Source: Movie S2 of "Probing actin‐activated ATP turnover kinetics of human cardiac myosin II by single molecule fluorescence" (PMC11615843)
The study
The authors develop a single-molecule fluorescence assay of ATP turnover by human cardiac myosin motor fragments cross-linked to actin filaments held on a coverslip. They compare several ways of holding the filaments on the surface.

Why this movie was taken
It tests one of these ways, a streptavidin-biotin link. There are no cells and no cardiac myosin here. Purified rabbit skeletal muscle actin filaments carry biotin phalloidin (for the link) and Alexa 647 phalloidin (the fluorescent label, shown in grey), on nitrocellulose-coated glass with adsorbed streptavidin. Bovine serum albumin (BSA, 1 mg/mL), a protein used to block the surface, has been added. Single panel, epifluorescence, field 122 × 122 µm. The caption gives 5 frames per second, shown at 10× speed; no clock or scale bar is described.

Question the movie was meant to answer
How do the filaments behave on the surface, over time, once BSA is present?

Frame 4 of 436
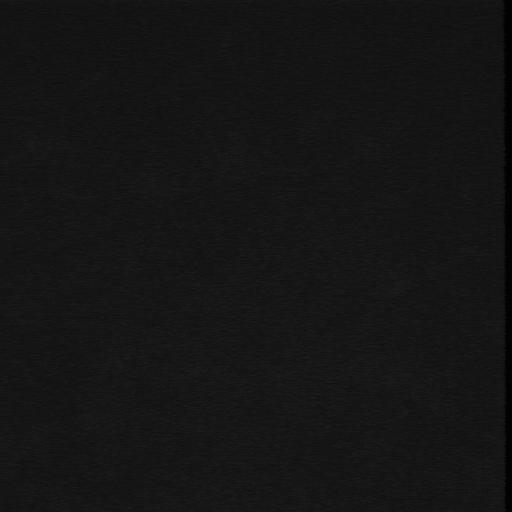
The system is a reconstituted one: actin filaments, two-stranded helices of actin subunits about 7 nm thick, held on a coated coverslip. Phalloidin binds at the junctions between subunits and locks them together, so the filaments should neither grow nor shrink appreciably. Some phalloidins carry Alexa 647, which makes a filament visible, and others carry biotin, which streptavidin adsorbed on the nitrocellulose can grip almost irreversibly. With no myosin present, nothing drives the filaments; any movement would have to come from thermal agitation or fluid flow, resisted by the attachments.

The experiment asks how well those attachments hold with BSA present. BSA covers bare nitrocellulose and should suppress nonspecific sticking, leaving the biotin links to do the work. It could also mask streptavidin or displace it. A filament held at many points should lie still, one held at a few should wriggle between them, and a free one should diffuse away.

For now the filaments' state cannot be read. The first three frames are dark, and here the field rises to a faint glow with no filament resolved, so the Alexa 647 has probably only begun to be excited, perhaps for part of one exposure. This frame therefore says nothing about binding.

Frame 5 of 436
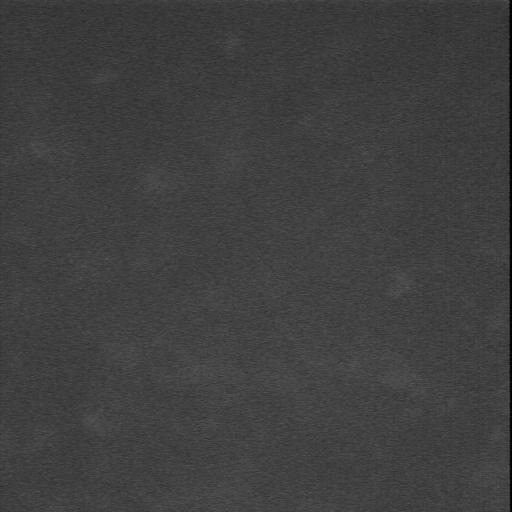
The Alexa 647 phalloidin on the actin is now fully excited, completing the switch-on that began one frame earlier. The whole field brightens together about threefold within one frame, about 0.2 s if every recorded frame is shown. Filaments diffusing in and binding would instead appear one by one, in separate places.

The actin is still not resolved. A filament lying in focus on the streptavidin surface would be a sharp line a few tenths of a micrometre wide, but only faint, soft-edged patches roughly 5–10 µm across stand above an even haze. These are probably filaments or clumps out of focus. They could be drifting in solution above the glass, or be attached to a surface that is not yet in focus. Epifluorescence excites the full depth of liquid, so unbound labelled actin or free dye could supply the haze. Attachment and movement cannot yet be judged.

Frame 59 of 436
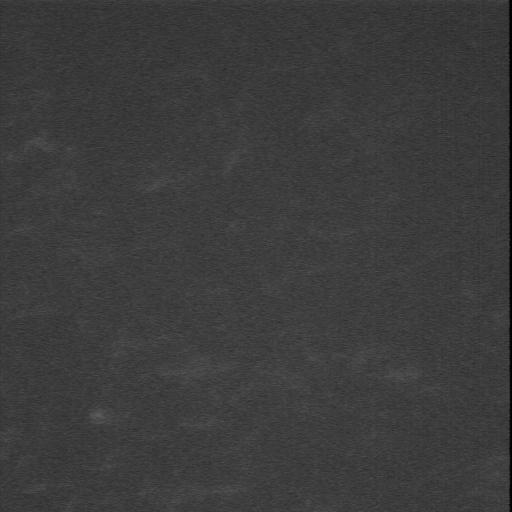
Two populations of actin now separate: one held at the surface, one free in the liquid. The compact spot and nearby elongated streaks keep their places throughout, about 11 s if every recorded frame is shown, apart from brief losses of focus near frames 20 and 33. Free filaments or clumps would have wandered off, so these are probably attached, though biotin-streptavidin cannot be told from nonspecific sticking. Several other patches travel in one shared direction at roughly 4–7 µm/s, some leaving the field while others enter, until about frame 40. Shared movement suggests residual flow carrying unbound actin, rather than diffusion. Beside the compact spot, an extra patch present from about frame 23 separates into a thin streak by frame 43 and is gone by 46, possibly a drifting filament that caught there briefly.

By frame 36 the attached patches narrow into faint streaks all over the field together. Such a simultaneous change fits focus approaching the glass, not filaments binding or growing. The earlier alternatives therefore both apply: some actin was drifting, some was attached but out of focus. The streaks change subtly in shape, so wriggling between attachments is possible.

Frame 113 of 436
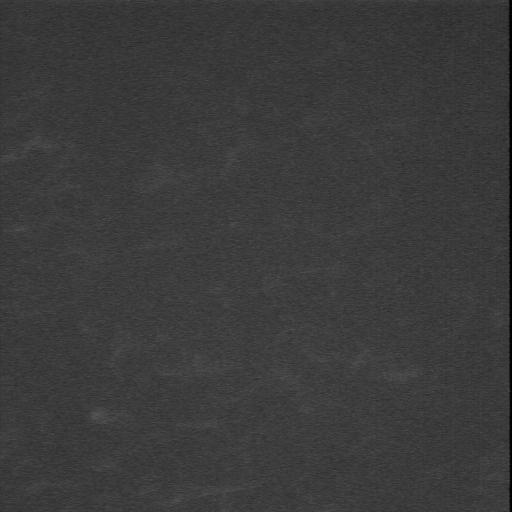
The attached actin stays tethered but not pinned along its whole length. Over these 54 frames, about 11 s if every recorded frame is shown, the compact spot and the main streaks keep their places, with no clear detachment, directed gliding or drift. The flow that carried free actin earlier is no longer seen. BSA is therefore not visibly stripping these filaments from the surface on this timescale.

Individual outlines still fluctuate. A knot in the upper left half forms a small loop at the start, narrows to a fork by about frame 68 and opens again near frame 110, while its thin tail and the bent filament near the left edge stay recognisable. A focus change should blur neighbours together, so this unequal, reversible change favours thermal wriggling of loosely held segments. Phalloidin-stabilised actin is known to be stiff over roughly 15–20 µm, so visible bending implies widely spaced anchors or free ends, perhaps because few biotins engage streptavidin. BSA need not have caused the looseness: in the authors' matching recording before BSA, thin filaments also keep their places and change shape about as much over 15 s.

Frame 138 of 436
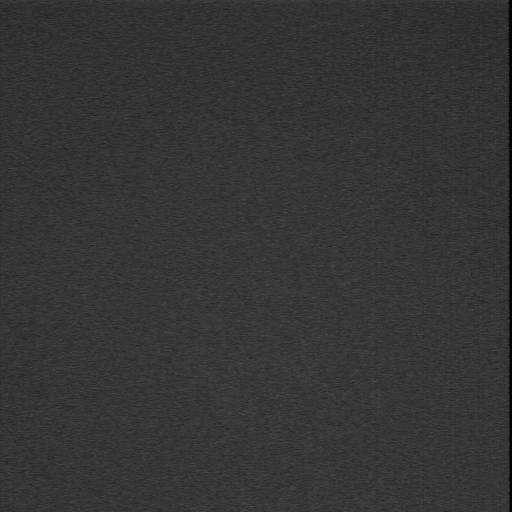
The actin stayed attached while the view moved away, so this interval shows neither release nor binding. Up to frame 124 the compact spot and main streaks hold their places, extending the record of stable tethering. At frame 125, one frame later, all filaments are lost together while the haze stays about as bright.

Photobleaching would be gradual, and thermal rupture of separate biotin-streptavidin links would free filaments one at a time. From about frame 127 to 132 actin reappears, and part of it is the old pattern: a short streak, a hook and several fainter filaments recur in the same arrangement, all displaced by a single shift of about 77 µm, with brighter spots and filaments from a neighbouring area entering beside them. One rigid shift over so large a distance means the coverslip was moved with its filaments still on it. Flow would not carry separate filaments away in formation.

The actin is again unresolved at frames 134 and 138, and the haze is slightly dimmer by 138, perhaps from weaker excitation or a changed position. Neither blank field measures attachment.

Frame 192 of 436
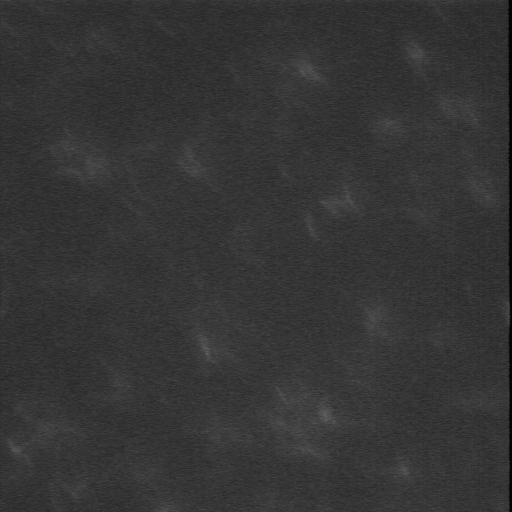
The actin here is bound to the surface as a fixed array. It comes into view as smeared patches by frame 152, then the pattern shifts by about 50 µm to frame 156 and by a further 70 µm to frame 165, with at least seven clusters keeping their spacing. Flow would shear and scatter free filaments, so the coverslip was probably moved again and carried its attached actin along.

At frame 165 focus is best, and the actin appears as curved, looped filaments around compact, possibly tangled knots. Bends a few micrometres across are tight for stiff phalloidin-actin, so attachments or tangling may hold them in place.

The clusters then stay put to frame 192, about 5 s if every recorded frame is shown, without visible release. Thin filaments fade and the rest blur, mainly by defocus, with bleaching possible. Blur stretches sideways before focus but obliquely afterwards, which suggests astigmatism. Focus alone can therefore change the outlines of differently oriented neighbours unequally, and shape changes here do not by themselves show wriggling.

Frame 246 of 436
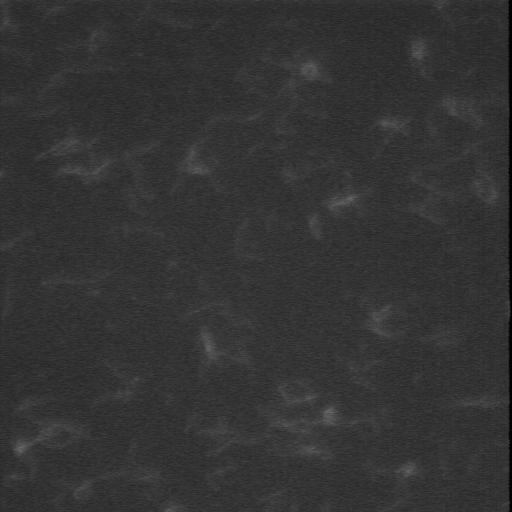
The actin filaments remain tethered, with slack segments between a few firm attachments. Thin filaments that seemed lost at frame 192 reappear across the field by frame 201, and the same clusters stand where they were. Their earlier fading was therefore mainly defocus, not bleaching or release. No cluster drifts or leaves through frame 246, about 11 s if every recorded frame is shown, so BSA is still not visibly freeing this actin.

Within that fixed layout, outlines keep changing. A forked cluster right of centre becomes a short bar by frame 210, while the crescent beside it broadens. That pair could reflect focus and astigmatism, since one orientation sharpens as the other blurs. Wriggling is clearer at the upright streak just left of centre, which has two thin side arms at frame 205. Between frames 206 and 208, about 0.4 s, the upper arm swings away from its place, and a bright segment beside it then moves some 4 µm by frame 235, while the streak and the arched filament above it hold still. Faint strands near the right edge also shift. Thermal motion of free ends explains such local movement better than focus. The slight overall dimming by frame 246 could be Alexa 647 bleaching or focus.

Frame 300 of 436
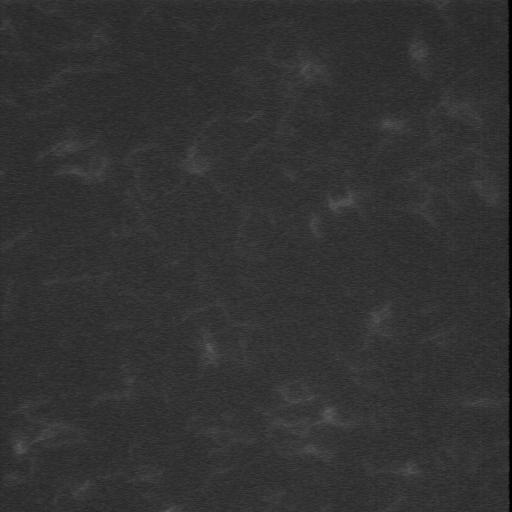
The actin clusters stay tethered, but some thin actin beside them lets go. Every main cluster keeps its place through these 54 frames, about 11 s if every recorded frame is shown, and this layout has now held since frame 165, about 27 s. Near the left edge, however, a rod about 4 µm long under a straight filament pivots from frame 250 to 256, settles back, then disappears within about two frames near 262, leaving only a diffuse glow while the filament above stays sharp. Below it, a V-shaped cluster loses the upper of its two arms between about frames 295 and 300. These pieces probably lost their last close attachments, although an end swinging up from the glass would look similar. BSA is thus not loosening the main anchors, while weakly held pieces can still leave.

Other segments fluctuate in place: the short bar right of centre gains small upturned ends by frame 300. These changes have no common direction, as expected of thermal motion rather than flow.

The actin signal fades by about 2% per second across the field, close to the rate in the recording before BSA. Alexa 647 bleaching therefore explains it better than loss of filaments.

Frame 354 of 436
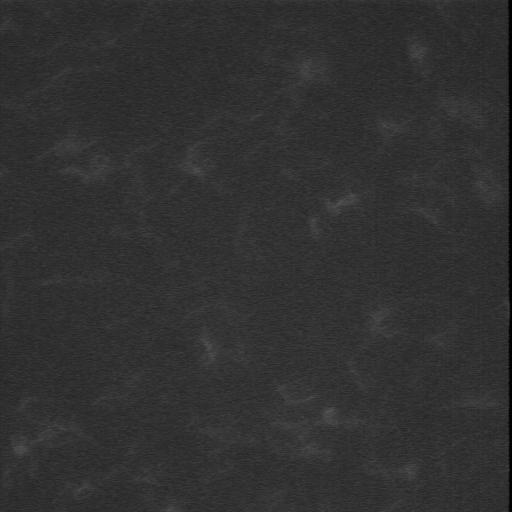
The actin filaments stay tethered at their anchors while slack segments between them keep wriggling. All main clusters hold their places through frame 354, so this layout has lasted about 38 s since frame 165 if every recorded frame is shown, with no cluster released in BSA.

A thin arm several micrometres long beside the upright streak just left of centre shows this. Around frames 309–318 it runs outward with its tip bent upward, by about 324–342 it points down and outward, and it is still there at frame 354, dimmer but not lost. The streak keeps its position and tilt throughout, and a focus change should affect both together. The ring-like loop in the lower middle opens into an arc at frame 327, closes again by 336 and is open at 349 and 354, without net displacement. Below the forked cluster right of centre, a stack of short strands collapses between about frames 320 and 330 into one oblique bundle. Thermal bending of segments this long is expected to relax within a second or so, so poses kept for several seconds suggest that segments also catch on weak contacts.

The actin signal keeps fading over fixed clusters, consistent with Alexa 647 bleaching plus some defocus.

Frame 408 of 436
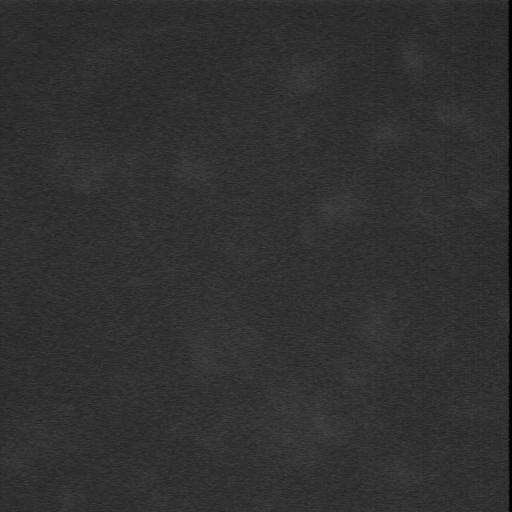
One actin filament probably breaks here, while the clusters around it stay tethered. A straight filament about 16 µm long near the left edge loses its middle between frames 362 and 368, about 1 s if every recorded frame is shown. A rod about 9 µm long stays in place, and a short piece at the far end turns crosswise and remains there, apparently still anchored. The gap stays open to frame 404. Bleaching would dim the whole length, yet the surviving rod keeps its brightness as the missing stretch falls to background. Damage from light-excited dye is a possible cause; reactive oxygen species are known to affect actin (PMC9538341). A segment lifting off the glass, or two filaments that had overlapped, could look alike.

No main cluster is released through frame 406. The free end of the arched filament above the upright streak moves about 2 µm while its arch stays put, so slack segments still bend.

Between frames 406 and 408 the actin blurs across the whole field. The wider clusters persist as soft patches in the same arrangement, displaced together by only 1–2 µm, so the filaments probably remain bound while focus leaves the glass. Attachment of the thin filaments can no longer be checked.

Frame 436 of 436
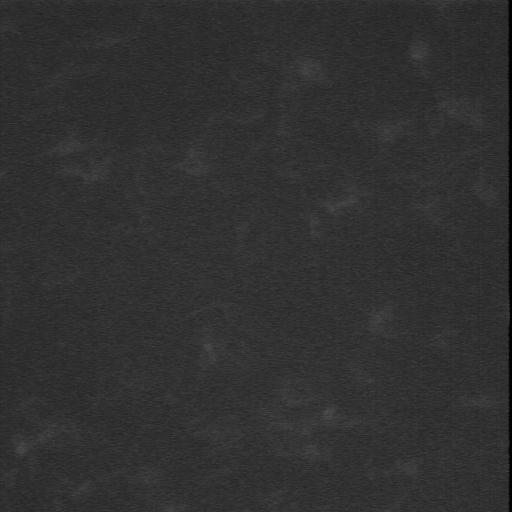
The actin clusters never left the surface: by frame 413, a second after the blur, the same clusters return in the same arrangement, with fine strands again visible near the upper left. Release could not restore that layout, so the blur was defocus. The clusters then hold to the last frame, about 54 s after frame 165 if every recorded frame is shown; since frame 205 none of the main ones has moved by more than about 1 µm. The gap in the filament near the left edge is still open, and the crosswise piece beyond it is still in place, so that break was lasting and not a passing blur.

Slack segments probably still wriggle between anchors. In the lower middle, a faint strand is diffuse at frames 413 and 417, sharply bent at 422 and 427, and flatter at 431, while the compact knot beside it stays put. Bending toward and away from the glass could contribute, and this strand is close to noise.

Overall, the actin is durably tethered but not held flat along its length, as expected if few biotins are engaged. Filaments recorded before BSA also hold their places and flutter to a similar degree, so BSA produced no large release here. The movie cannot show whether streptavidin or nonspecific sticking forms the anchors.

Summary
Phalloidin stabilises these actin filaments and carries the Alexa 647 label and the biotin that streptavidin on the glass can hold. Without myosin, only heat or flow can move them. Times assume every recorded frame is shown at 5 per second.

Excitation begins at about 0.8 s. Until about 8 s some unbound actin drifts with flow at roughly 4–7 µm/s, while blurred streaks and a compact spot hold their places until about 25 s. Between about 25 and 32 s the coverslip is moved to another region; part of the first pattern reappears intact about 77 µm away, so it stayed attached. From about 32 s to the end (87 s), clusters and curved filaments keep the same arrangement, even through a brief defocus near 82 s. No main cluster leaves or moves by more than about 1 µm. Thin segments beside them bend and swing, and a few are lost: a 4 µm rod near 52 s, an arm of a V-shaped cluster near 60 s, and the middle of a 16 µm filament near 73 s. The actin signal fades by about 2% per second, as before BSA, which fits Alexa 647 bleaching.

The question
With BSA present, the actin largely stays on the surface: clusters keep their arrangement from frame 165 to 436, about 54 s, as frames 192, 354 and 436 show. Filaments remain loose between their anchors, best seen in the arms that move beside steady neighbours at frames 205–235 and 309–354. Weakly held pieces can let go or break (frames 262, 300 and 362–368). Movie S1, taken before BSA, also shows filaments holding their places with similar shape change over 15 s and a few small losses over about 20 s. BSA thus causes no mass detachment here, but with one recording of each, and in different regions, a small loosening cannot be excluded. Nor can the movie show whether streptavidin forms the anchors, or whether attachment lasts for minutes.

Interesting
1. Much of the actin sits in compact knots (frames 165–436). Streptavidin has four biotin sites and is known to cross-link biotinylated actin, even coiling it into spools (PMC3578877); any that leaves the glass could do so here, and aggregates formed beforehand are equally possible. Clustering is fairly sure, its cause a guess. Test: image the actin before it meets streptavidin, and vary the biotin phalloidin fraction.

2. Some filaments bend within a few micrometres (frame 165), tightly for phalloidin-actin. Anchors or tangling may trap bends made during landing or flow. I am moderately sure of the curvature. Test: image single filaments in TIRF as they land, with and without flow.

3. Segments swing between fixed points, and one filament opens a lasting gap (frames 362–368) without any motor. Few engaged biotins could explain the swinging, and light damage the gap. For a turnover assay, both could shift or remove the actin under single-molecule events. Confidence is good for the movements, low for the causes. Test: image in TIRF with focus locked while varying biotin density, illumination and oxygen scavenger, with a biotin-free control for nonspecific anchors.

